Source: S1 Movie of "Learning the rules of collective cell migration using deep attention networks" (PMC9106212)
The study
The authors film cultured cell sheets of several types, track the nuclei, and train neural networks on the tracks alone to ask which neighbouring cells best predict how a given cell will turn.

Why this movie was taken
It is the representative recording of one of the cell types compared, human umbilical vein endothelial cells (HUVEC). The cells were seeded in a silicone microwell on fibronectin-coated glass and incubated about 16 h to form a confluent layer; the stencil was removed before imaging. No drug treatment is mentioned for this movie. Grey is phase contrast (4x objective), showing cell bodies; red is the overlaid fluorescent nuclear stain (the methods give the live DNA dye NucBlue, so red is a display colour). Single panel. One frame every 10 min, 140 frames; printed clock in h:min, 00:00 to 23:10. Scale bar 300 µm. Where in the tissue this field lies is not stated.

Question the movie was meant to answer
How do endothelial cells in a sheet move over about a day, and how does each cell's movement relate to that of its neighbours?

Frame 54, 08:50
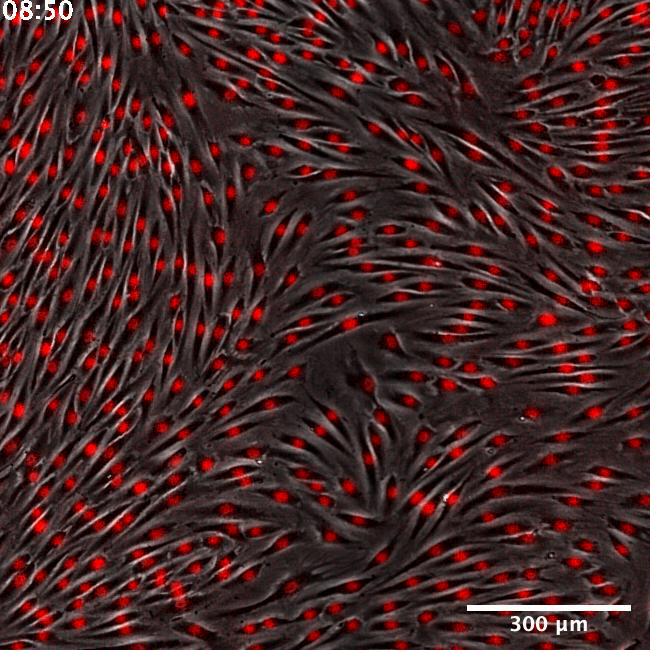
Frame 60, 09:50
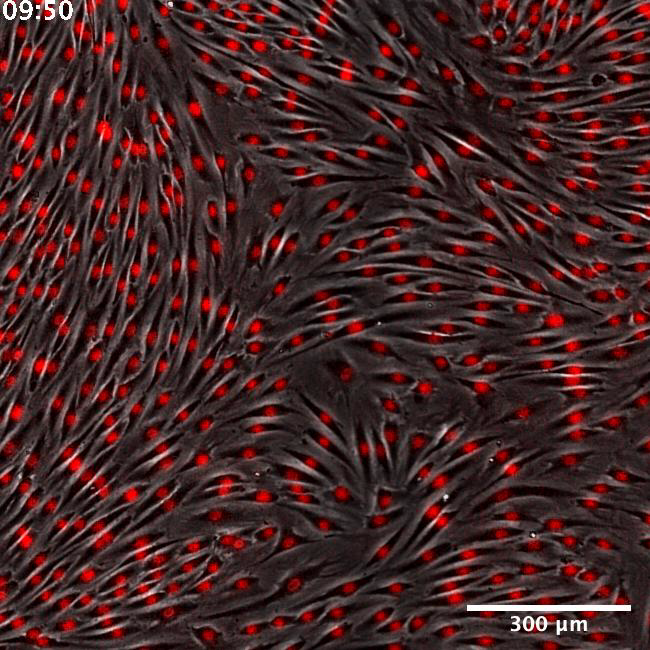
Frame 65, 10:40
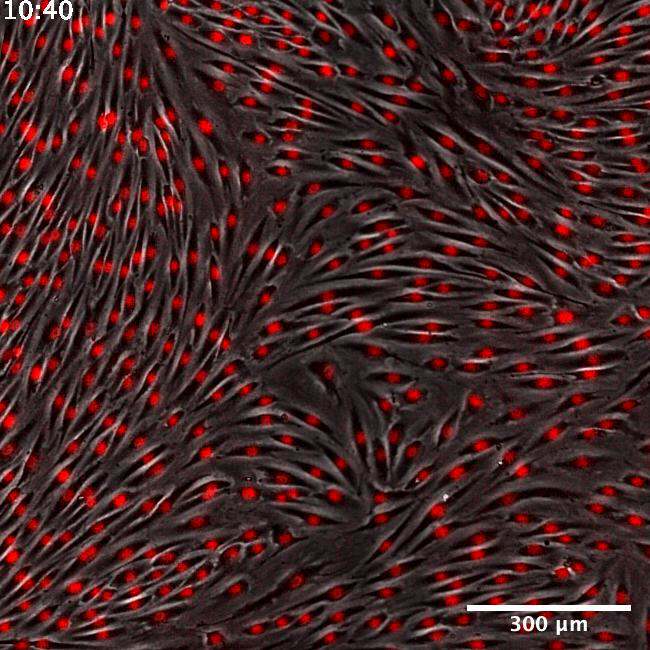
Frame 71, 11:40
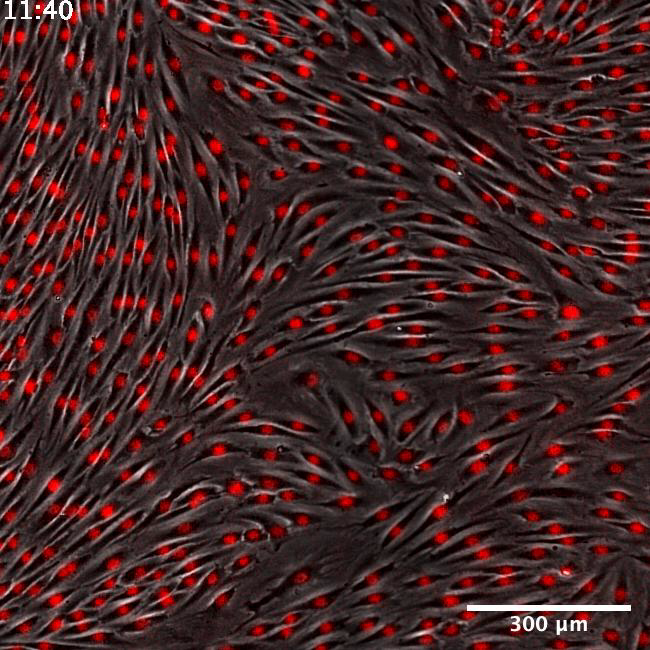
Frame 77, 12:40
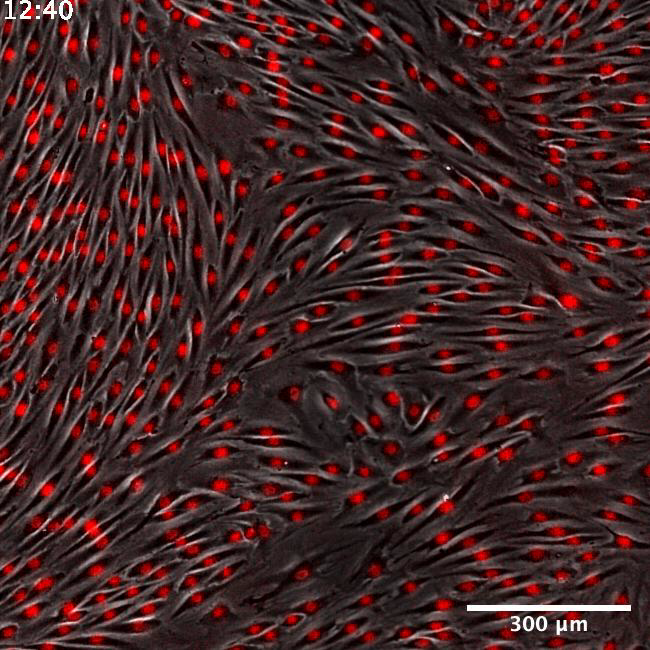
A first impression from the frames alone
One sparse patch fills within hours while a nearby one stays open for about 13 h. Frames: the central gap is entered from about 09:50 and is crossed by aligned spindles by 16-17 h. The patch below it, already flat near 09:50, stays nucleus-poor to 23:10 and shifts less than about 100 µm, although motile spindles border it. Faint oblique streaks cross it. Inference: open space alone does not recruit cells. The lower patch may be held by a slow, strongly adherent or tense spread cell, or its neighbours may simply lie parallel to its edge and slide past instead of pointing in. The second idea makes neighbour orientation at a gap's rim a rule for whether the gap fills.

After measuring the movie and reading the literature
Apparent holes may be oversized, flat cells
In one film of a blood-vessel cell sheet, one nucleus-poor patch stayed nearly free of nuclei for about 14 hours while a nearby one was crossed by other cells; each contained one flat cell, slow in the first and mobile in the second, but whether that cell covers the patch could not be proved.

Limits first. This is one HUVEC movie with two patches. No membrane label exists, and a line test run to assign the lower patch to a cell did not single out my candidate (weakest barrier in 10 of 58 frames). Adhesion, tension and senescence are untested.

The reader's contrast is real. The lower site is the most persistently nucleus-free fixed place in the field: no nucleus within 40 um of its core from frame 53 to the end, 14.7 h, against a median of 0.8 h and 7.5 h for the next site. The central site is crossed by three to five nuclei per two hours between frames 66 and 113. Drift and repeated frames are excluded. The lower patch does move, 121 um, and spindles enter it from about frame 128.

'Gap' is probably the wrong word. In frames 82-94 the lower patch is a flat outlined area with nucleus 428 inside it. A second nucleus, 471, lies in the central gap. Both can be followed for 140 frames, rank first and second of 282 in nuclear territory, and have low phase contrast around them (7th and 2nd percentile of 303). Territory is partly circular beside a void, and several rim cells are also flat. The clear difference is movement: 471 went 217 um net at the field's median speed, out of its patch; 428 went 74 um at less than half that speed. That fits the reader's slow spread cell, though shared cover by several cells is a serious rival, mainly after frame 104.

The rim-orientation rule is not supported. Both rims are mixed and orientation does not predict lifetime over 242 voids. Cells pointing at a void move along that line, but not net inward. A +1/2 defect stood at the lower site until about frame 61, and winding is almost always zero from frame 69 while the patch persists.

The slow-owner idea does not generalise either: larger cells are not slower, and owner speed does not predict void lifetime. Another long-lived void has no single owner visible. One of three other movies, of a different cell type, holds an analogous flat cell.

The source passages and nine figures examined do not report this. The nearest paper opened, PMC8907270, describes enlarged senescent cancer cells that look like empty space and act as obstacles. What is left as new is an endothelial pair, one slow and one mobile. I rate it an ordinary case of a known kind and a caution for nuclei-only tracking.

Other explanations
(1) Shared cover: flat edges of several rim cells (327, 281, 329, 428), especially after frame 104. Supported by the line test and by low phase contrast around several rim cells; against it the outline around 428 in frames 82-94. About 35% over the whole 14 h. (2) Rim-orientation rule: about 7% as main cause. Rim radiality is mixed for both (lower 0.15 to -0.02; central -0.08 to 0.12); lifetime vs rim orientation rho -0.09, p=0.15, 242 voids. Over 4,327 nucleus-void observations (not independent), cells pointing at the void move more along the radius (rho 0.35) but not net inward (rho -0.06). Positive control: cell axis predicts own motion, mean cos2 0.66, n=11,460. Radiality averages a whole rim, so a sector-level effect remains possible. (3) Topological defect: winding +1/2 at the lower site in nearly all sampled frames 29-61, then 0 from frame 69 apart from one value of -0.5 on the largest circle. It may have helped open the patch but does not persist; about 10%. (4) Bare or non-adhesive glass: normal occupancy there earlier (1.81 vs 2.38 per disc, 16th percentile, frames 1-59), late entry of cells; about 5%. (5) Unstained nucleus hidden in the patch: not excluded, about 5%. (6) Drift, repeated frames: rejected. (7) Fewer detected nuclei overall (516 to about 410; red also fades) cannot single out one site. Percentages overlap, as (1) and (3) can act together.

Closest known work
Nearest, opened by passages: PMC8907270. In confluent MDA-MB-231 cultures, spontaneously senescent, hugely enlarged cells 'very much appear to be empty spaces, free of cells', act as obstacles, and normal cells move along their edges. Same: apparent empty space as a spread cell that others skirt. Differs: cancer line, area sometimes over 100-fold; here HUVEC, about 2-fold nuclear territory, no senescence test. Left as new: one HUVEC field with a slow and a mobile candidate side by side. PMC13469578 opened by passages: simulated true holes, stabilised by tangential neighbours, nucleated by +1/2 defect pairs; same as the reader's rim rule, but for real holes and not supported here. PMC8835708, abstract only: giant multinucleate endothelial cells in human aorta; the two candidates here show one nucleus each. HUVEC senescence papers in checks not opened.

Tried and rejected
Rim orientation for lifetime and net inward movement: no support. General predictors of void lifetime: owner speed null (rho -0.02), owner territory weak (0.13), void size weak (0.16), mean rim speed weak (-0.17, p=0.009); five tests, voids not independent. Line test of ownership: did not identify 428 or 471. Void co-moving with 428: void centre wanders (SD 22-47 um), and 428 is on the rim in 47 of 64 frames, fewer than rim cells 327 (59) and 281 (52); 322 is within 110 um of the fixed site more often than 428 (92% vs 83%). Polyploid nucleus: not indicated; areas at the 79th and 58th percentile, mean red at 2nd and 0.5th, summed red below the field's 5th percentile (9,502 and 9,455 vs 10,011), in an 8-bit display movie. Single giant cell at the upper-right long-lived void: none seen.

